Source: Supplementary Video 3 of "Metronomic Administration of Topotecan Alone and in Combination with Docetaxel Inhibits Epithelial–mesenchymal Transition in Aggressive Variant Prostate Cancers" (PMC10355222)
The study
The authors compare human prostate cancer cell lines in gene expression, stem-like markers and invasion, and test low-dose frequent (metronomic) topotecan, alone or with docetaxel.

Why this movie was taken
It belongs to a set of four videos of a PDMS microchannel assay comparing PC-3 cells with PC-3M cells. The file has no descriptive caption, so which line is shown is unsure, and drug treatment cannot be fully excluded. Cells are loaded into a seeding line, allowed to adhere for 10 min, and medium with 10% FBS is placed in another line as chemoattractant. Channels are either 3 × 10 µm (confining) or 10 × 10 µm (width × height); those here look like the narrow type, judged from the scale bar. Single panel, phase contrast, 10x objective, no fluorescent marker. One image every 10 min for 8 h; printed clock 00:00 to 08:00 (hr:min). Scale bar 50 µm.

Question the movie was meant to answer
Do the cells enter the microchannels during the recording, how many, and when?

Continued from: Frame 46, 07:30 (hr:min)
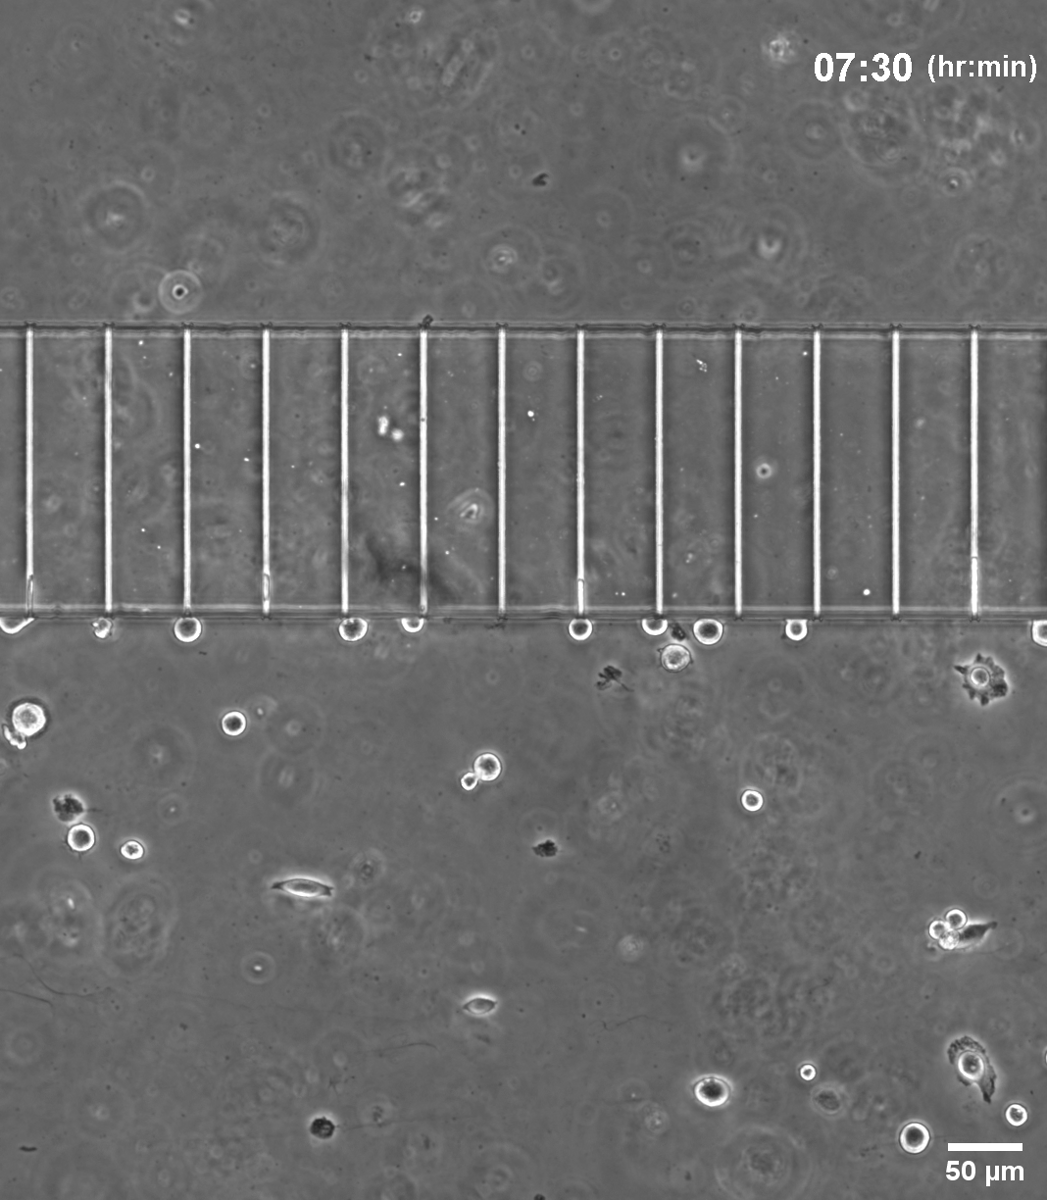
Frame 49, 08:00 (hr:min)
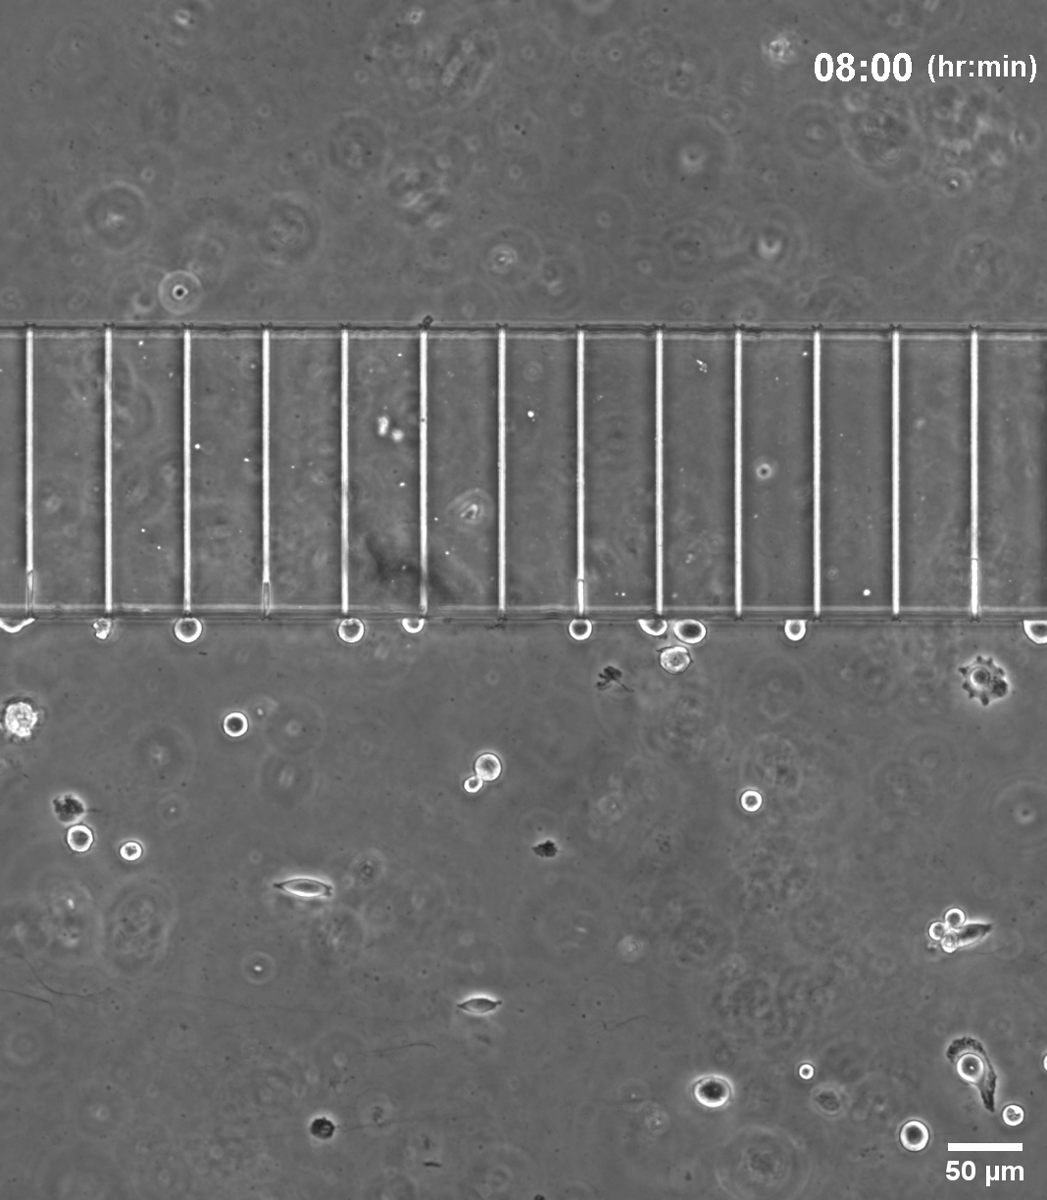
The recording ends with the cells stalled at the narrow openings. Two bodies got fully inside: a small one in the fourth channel by 00:50, which could be a small cell or a fragment, and one convincing larger cell, the thirteenth, by about 04:00. Nothing crossed. The body in the fourth now slides back as a unit, its front from about 31 to 23 µm and its rear to the mouth, so even a small body loses its hold. The first cell gains only a few micrometres, while the eighth and thirteenth hold. Across the movie, protrusion is easier than moving the body in, consistent with nuclear resistance and weak front traction, though neither was measured.

The tenth's former occupant slides about 13 µm further and presses against the ninth's cell, so wall contact still competes with entry. The left-edge cell becomes coarsely granular and ragged by 07:50, strengthening the case for blebbing or death. The upper-right cell's spikes shorten into blunt knobs, whereas the lower spindle, probably without a nucleus, lengthens slightly, so contraction is not universal. Neither cell line nor treatment can be inferred.

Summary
These prostate cancer cells must adhere, polarise, push an actin-rich protrusion into a channel about 3 µm wide, then pull a much wider body and nucleus after it. They began round at 00:00, many already at the channel mouths. By 00:50 a small body, about 9 µm wide, had passed wholly into the fourth channel. By 01:00 seeding-area cells had spread or elongated, and protrusions occupied four more channels. The deepest, in the eleventh, reached about 85–90 µm at 01:30 but was gone by 03:00 without its body following. The thirteenth cell started later: its front peaked near 75 µm at 03:20 and its body was inside by about 04:00. It then slipped back to about 43 µm instead of advancing. From 01:40, and more widely after 05:30, many cells contracted and rounded, and by 08:00 few remained spread. Protrusion was thus common and reversible, while body entry was rare. Nuclear resistance and weak front traction could both explain this, as could failing adhesion or declining cell health; none was measured.

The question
Yes, cells enter, but few do. Two bodies became fully enclosed among thirteen channels. One convincing larger cell entered the thirteenth between 03:30 and 04:00. A small body entered the fourth by 00:50, later showed a closed rear about 10 µm inside, and slid back to the mouth after 07:30; whether it is a small cell or a fragment is unsure. Partial entries, with bodies remaining outside, occurred at least in the first, third, fifth, eighth and eleventh. None crossed. The timing is clear to about 10 min, but nuclei in the channels are not resolved. At least three bodies enter fully in the companion video with similarly narrow channels, so this width does not by itself forbid entry. Since line and treatment are unknown, this movie cannot compare cell lines or treatments.

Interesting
1. The thirteenth cell moved backward and shortened after entering, and the small body in the fourth also slid back. Entry and onward migration may need different machinery, with wall adhesion or gradient sensing failing inside. The retreats are clear, but there are only two bodies and the cause is a guess. Imaging paxillin, F-actin and the nucleus, with and without a serum gradient or ROCK inhibition, would test this.

2. One round cell spread with a single visible nucleus, stretched past 200 µm, and drew out a thread that was gone by 06:10. The visible nucleus stayed with the channel-facing end through 01:40, so the other end, which forked, contracted and re-lengthened, is probably a motile fragment without a nucleus, torn off by opposing traction. Separation is fairly sure; absence of a hidden second nucleus is not proven. Enucleated cells polarise and migrate on open surfaces in other work (PMC7500557). Nuclear and membrane labels would settle it.

3. Cells spread early, then rounded widely, and the left-edge cell became granular. High contractility, adhesion loss, declining conditions or drug stress could explain this. The trend is clear, the cause unknown. Viability dyes, ROCK inhibition, extra matrix coating and untreated controls would help separate these.

